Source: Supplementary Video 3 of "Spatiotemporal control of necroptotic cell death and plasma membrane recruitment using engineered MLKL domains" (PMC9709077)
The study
The authors build light-controlled versions of MLKL, the executioner protein of necroptosis (a regulated form of cell death), and test how human HEK293T cells respond to them. The construct here, FLAG-MLKL-CRY2olig-mCh, joins a FLAG tag, residues 1-140 of MLKL, the plant photoreceptor domain CRY2olig, which self-associates in blue light, and the red fluorescent protein mCherry.

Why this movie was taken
It is part of the basic description of the tool. Live HEK293T cells express both the construct and the calcium sensor GCaMP6 (brighter when intracellular calcium rises). The same field is shown in two greyscale panels: left, labelled Flag-MLKL, is the mCherry signal showing where the construct is; right is GCaMP6. Blue light is given at the start of the movie. Spinning disc confocal imaging; 20 frames, with a printed clock running from 00:00 to 01:35 (read as min:s, so about 5 s per frame). No scale bar is visible in the supplied frames.

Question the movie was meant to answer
After blue light, do the distribution of the MLKL construct and the intracellular calcium signal change, and if so, where and when?

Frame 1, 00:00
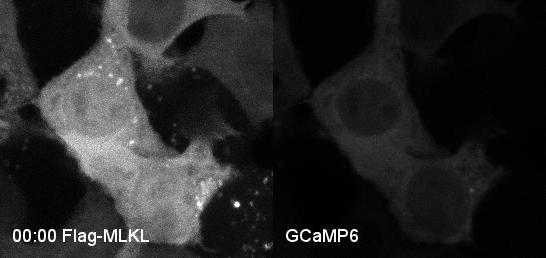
The system is a set of HEK293T cells carrying a light-triggered fragment of MLKL. In natural necroptosis, RIPK3 phosphorylates MLKL's pseudokinase domain, releasing the N-terminal helical bundle to oligomerize, bind phosphoinositides and permeabilize the plasma membrane; calcium or sodium entry has been proposed as part of that damage [PMC4725247]. This construct keeps residues 1-140 but lacks the pseudokinase domain, so CRY2olig clustering replaces the upstream signal. The experiment asks whether forced clustering moves the fragment, and whether calcium then rises. That isn't guaranteed: in HEK293T cells an untagged fragment of residues 1-154 did not kill, apparently because the helix after the bundle restrains it [PMC4725247].

At 00:00 the cells look essentially unactivated. The construct is mostly diffuse through the cytoplasm of the two brightest, adjoining cells, extends into their nuclei, and shows no continuous enrichment at the plasma membrane. The bright puncta beside the upper nucleus and along the lower cell's margin are already present, so they are probably vesicles or pre-existing aggregates rather than light-induced clusters. Neighbours express varying, mostly lower amounts, giving a range of doses.

GCaMP6 is uniformly dim in the cytoplasm and dimmer still in the nuclei, consistent with low resting calcium and a largely nucleus-excluded sensor. Two neighbours carry less sensor, so they must be judged by relative change. Exciting GCaMP6 normally requires blue light, so imaging itself probably keeps CRY2olig activated.

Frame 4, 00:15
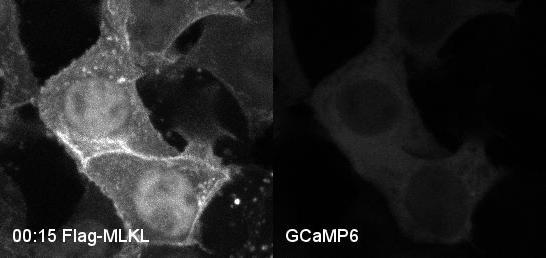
The cells have moved the MLKL fragment from the cytosol to the plasma membrane within about 5 s of light. By 00:05 the construct already outlines both bright cells, and the pattern changes little through 00:15. Diffusion could deliver it this fast. Probably CRY2olig clustering multiplies weak contacts between the helical bundle's basic residues and membrane phosphoinositides into stable binding.

The shared border is brightest, partly because two membranes meet there and the broader band may be membrane lying obliquely. Dimmer neighbours also gain rims, so the highest expression isn't required.

The cytoplasm is depleted while the nuclei keep their construct and now stand out. Nuclear molecules probably cluster too and become too large to pass nuclear pores quickly. The older puncta persist, so they are not the main destination.

GCaMP6 does not rise; it dims slightly, perhaps through bleaching. Membrane recruitment therefore precedes any detectable calcium entry, and binding has not yet produced measurable permeabilization.

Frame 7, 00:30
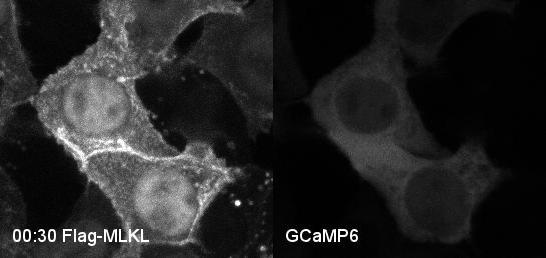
Calcium is now rising in three cells, about 15 s after the MLKL fragment reached their membranes. GCaMP6 begins to recover by 00:20, and by 00:30 it stands about 1.6- to 1.9-fold above its earlier low in both bright cells. The cell above looks fainter only because it holds less sensor; its relative gain, about 1.7-fold, matches theirs, although it carries less construct. A fourth neighbour, with weak sensor signal and less construct still, shows no sustained rise. The gradual climb, with no visible wave or spike, fits a slow leak through the plasma membrane, probably as bound clusters mature into permeabilizing assemblies. Release from stores could look similar, and GCaMP6 alone cannot separate the two.

The rise is strongest in cytoplasm flanking the shared border, about 1.9-fold against 1.6-fold on the upper cell's far side. That suggests local entry where the construct is densest, though a small focal shift could contribute. The nuclei stay dimmer, as expected for a mostly excluded sensor, but rise by a similar proportion.

The construct stays on the border while the remaining cytoplasmic pool turns grainier, probably small CRY2olig clusters. Neither bright cell has visibly swollen or ruptured.

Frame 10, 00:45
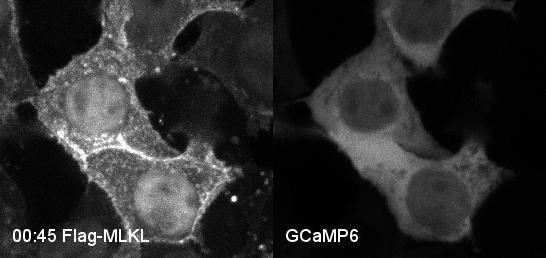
The calcium rise has become a sustained, accelerating increase throughout the cytoplasm, and the cell with less MLKL construct has overtaken the two strong expressers in relative terms. Its cytoplasmic construct started at about two-thirds of theirs, yet its GCaMP6 jumps from 00:35 and by 00:45 stands about six- to sevenfold above its low, against about three- to fourfold in the bright pair. More construct therefore does not mean a faster rise here. That cell may clear calcium less well or leak faster for its volume, or store release, perhaps triggered by signals such as ATP from its neighbours, may add to the leak; nothing in the movie separates these.

The nuclei brighten too, probably because calcium passes freely through nuclear pores to the little sensor inside. The zone beside the shared border remains brightest, but it was already so and the rest of the cytoplasm rises with it; overlapping or thicker cytoplasm may therefore explain much of it, weakening my earlier suggestion of local entry.

The construct stays on the membranes while the cytoplasmic pool grows more punctate, consistent with continued clustering. Nuclear construct holds steady, so that pool neither bleaches much nor drains out. No cell has visibly swollen or lost its sensor, so the membranes still retain large proteins.

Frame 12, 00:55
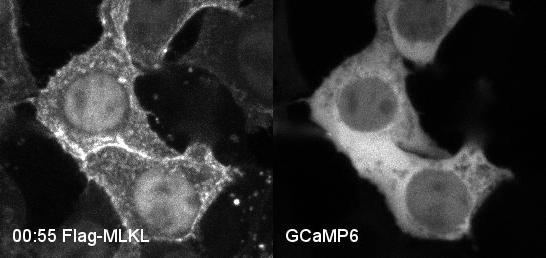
Calcium keeps accumulating in the three responding cells, so entry or release is still outpacing the pumps that would normally clear it. GCaMP6 brightens at 00:50 and again at 00:55, with no dip or oscillation, although the cell above already climbs by smaller steps. This favours a persistent leak over a brief store-release transient, although prolonged store release with secondary channel entry remains possible. The fourth neighbour, whose weak sensor signal began about as dim as that cell's, stays flat. It carries less construct and shows only a faint rim, so too little may have reached its membrane. Other dark neighbours may simply lack the sensor.

The brightest zone crosses the left part of the shared border without a gap, which fits overlapping cytoplasm as well as a local calcium source.

In the bright pair the MLKL construct hardly redistributes: it remains on the borders and in grainy cytoplasmic clusters, so calcium rises there without matching new recruitment. Existing assemblies probably keep leaking or mature further. The cell above changes more. Its lower margin starts to draw back and the construct lines that edge more sharply, an early sign of retraction, perhaps calcium-driven.

The lower bright cell's outer corner tip looks slightly rounder, perhaps an early bleb, but this is uncertain. The cytoplasm still retains GCaMP6, arguing against gross rupture.

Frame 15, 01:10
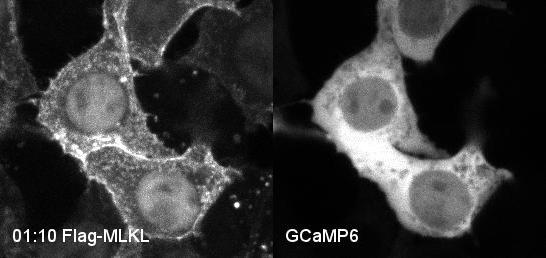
The cells have begun to retract while their calcium approaches a plateau. The cell with less MLKL construct levels off first, from about 01:00, and its lower margin pulls away from the upper bright cell, opening a gap by 01:05. The upper bright cell's outer corner draws in by roughly a tenth of a nuclear diameter, and the lower cell's concave outer margin fills out. Probably high calcium is activating myosin and loosening adhesions, though MLKL clusters might also disturb membrane-cytoskeleton links.

Cytoplasmic GCaMP6 still climbs in the bright pair, but their nuclei, which are not clipped by the display, are almost flat by 01:10. Nuclear signal has risen about sevenfold in the strong expressers and eightfold in the other cell. Such similar ceilings suggest balanced entry and clearance, or a sensor near its limit; they give no sign of a smaller leak at lower dose. A thin process at the field edge beside the upper cell, brightening since about 00:35, steps up again.

Sensor-free spots stand out more sharply in the lower cell's cytoplasm, probably vesicles or other organelles silhouetted by the brighter cytosol rather than new vacuoles.

The construct remains on the borders and in cytoplasmic clusters, and lines the retracting margins more brightly. The suspected bleb persists without clear growth. The cells still retain GCaMP6, so ion imbalance has not become rupture.

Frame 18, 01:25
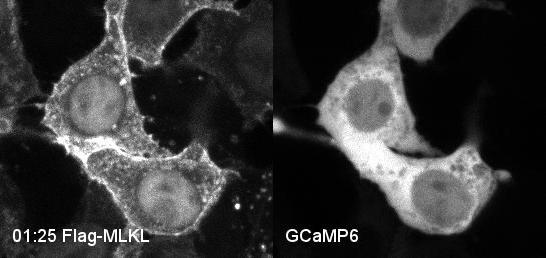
The two strongly expressing cells change shape faster as their calcium rise levels off. The upper cell's outer edge, already drawing in, has now moved by about a quarter of a nuclear diameter and smooths, leaving thin processes stretched behind it. The lower cell's outer corner also pulls back, leaving a sensor-filled tip on a narrow neck, while the margin beside its nucleus bulges slightly outward. This looks like continuing retraction and rounding; local swelling at that margin is possible, but the upper cell does not enlarge. The neck and tip could be a retracting process or a small bleb.

GCaMP6 stays high but no longer climbs clearly. The nuclei are flat without being clipped by the display, so entry and clearance may be near balance or the sensor near its limit. The cell above dims slightly from its plateau.

The process at the field edge brightens again from 01:20, its third step up, perhaps through more calcium, or because contraction is pulling thicker material into view.

The MLKL construct remains membrane-bound, and its shared-border band is broader, consistent with membrane tilting or folding as the cells contract. Both nuclei look smaller in section; shrinkage and a focal shift are indistinguishable here. Retained GCaMP6 still argues against rupture.

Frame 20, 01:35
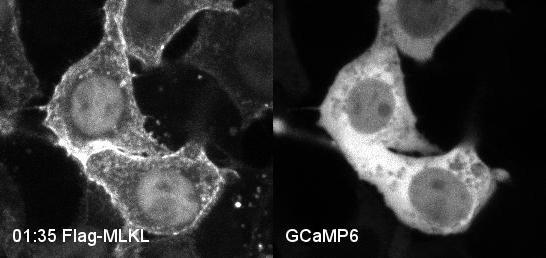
The two strongly expressing cells hold their high calcium while sensor-free spaces in the lower cell become more prominent. GCaMP6 stays near its plateau in nuclei and most cytoplasm, below the display limit, so the leak and the clearance are probably close to balance, though the sensor itself could be near its ceiling. The spots near the lower cell's outer corner, faintly present well before the plateau, now look larger, rounder and partly merged. This weakens my earlier view that they were only silhouetted vesicles: organelles may be swelling or fusing under ionic stress, although a focal shift could contribute. The upper cell's cytoplasm is mottled, but no more than before, so vacuolation is not shown there.

The edges retract little further. The bright process at the field edge fades somewhat but remains far above its starting level, so a sustained calcium rise there remains possible. The weakly labelled fourth neighbour still shows no comparable rise.

The MLKL fragment remains on the membranes to the end, and the cells keep their sensor without bursting. Here, recruitment within about 5 s precedes calcium elevation by roughly 15 s. That order supports membrane permeabilization, but without a dark or non-MLKL control it doesn't prove causation, and death itself isn't seen.

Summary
CRY2olig uses light to replace the kinase signal that normally activates MLKL. Clustering probably turns many weak lipid contacts of the MLKL fragment into stable membrane binding. At 00:00 the construct is mostly diffuse and GCaMP6 is dim. By 00:05 much of the cytosolic pool has moved to the plasma membrane, while the nuclear pool stays behind. GCaMP6 does not rise at first. It recovers from about 00:20, climbs clearly by 00:30 and brightens strongly through 00:55 without oscillating. A third cell with less construct starts with the two strong expressers, then rises faster in relative terms from 00:35 and levels off by 01:00; nuclear signal in the strong expressers flattens by about 01:10 and their cytoplasm soon after. A fourth, weakly labelled neighbour shows no comparable rise. The gradual rise fits a persistent leak through the plasma membrane that outpaces calcium clearance, though store release could contribute. Cells begin to retract from about 00:55 to 01:10, faster through 01:25, and by 01:35 sensor-free spaces look larger in one of them. The cells keep their sensor and do not burst, so the movie ends before any visible death. In another movie of this construct, blebs appear by about 02:30 and nuclear dye uptake by 13:30 (Supplementary Video 4).

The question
Both signals change, and the movie answers where and when clearly for these few cells. Most of the MLKL construct's move from cytosol to plasma membrane occurs between 00:00 and 00:05. It remains there through 01:35, strengthening slowly, and is strongest at the border between the two bright cells. Calcium rises later, from about 00:20, throughout the cytoplasm and also in the nuclei (compare 00:00, 00:30, 00:55 and 01:10). The brightest GCaMP6 zone does not establish local entry, because cytoplasm may overlap there. Cause is answered only partly: the order supports permeabilization, but this movie has no dark, CRY2olig-only or calcium-free control. Elsewhere in the study, cells outside a focal light spot keep the construct diffuse (Supplementary Video 5), so light drives recruitment, but that movie does not report calcium. The display clips only the brightest border zone; the plateau in the nuclei is real sensor signal, though the sensor may be near its limit.

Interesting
1. Calcium rises about 15 s after recruitment, and the lower-expressing cell reaches half its plateau earlier, near 00:42 against about 00:50. Membrane-bound clusters may need to mature, but dose alone does not set the pace. A fourth cell with less construct and a faint rim does not respond, so a threshold is possible. The lag is clear; the dose relation is open with so few cells. Test: vary light and expression, track cluster size, and compare calcium-free medium with store depletion.

2. The nuclear construct stays steady while the cytosol empties. Light may trap it as oligomers too large to exit quickly, leaving a pool unable to reach the plasma membrane. Retention is clear; trapping is a guess. Test: nuclear photobleaching before and after light, or adding a nuclear export signal.

3. All three responding cells retract, and the lower strong expresser looks vacuolated late, without clear overall swelling. Calcium may drive contraction, and ionic stress may swell organelles. I am fairly sure of retraction, less so of vacuolation, since focus may shift. Test: z-stacks with ER and endolysosomal markers, myosin inhibition, calcium chelation, and longer imaging with a membrane-impermeant dye to see whether cells die.

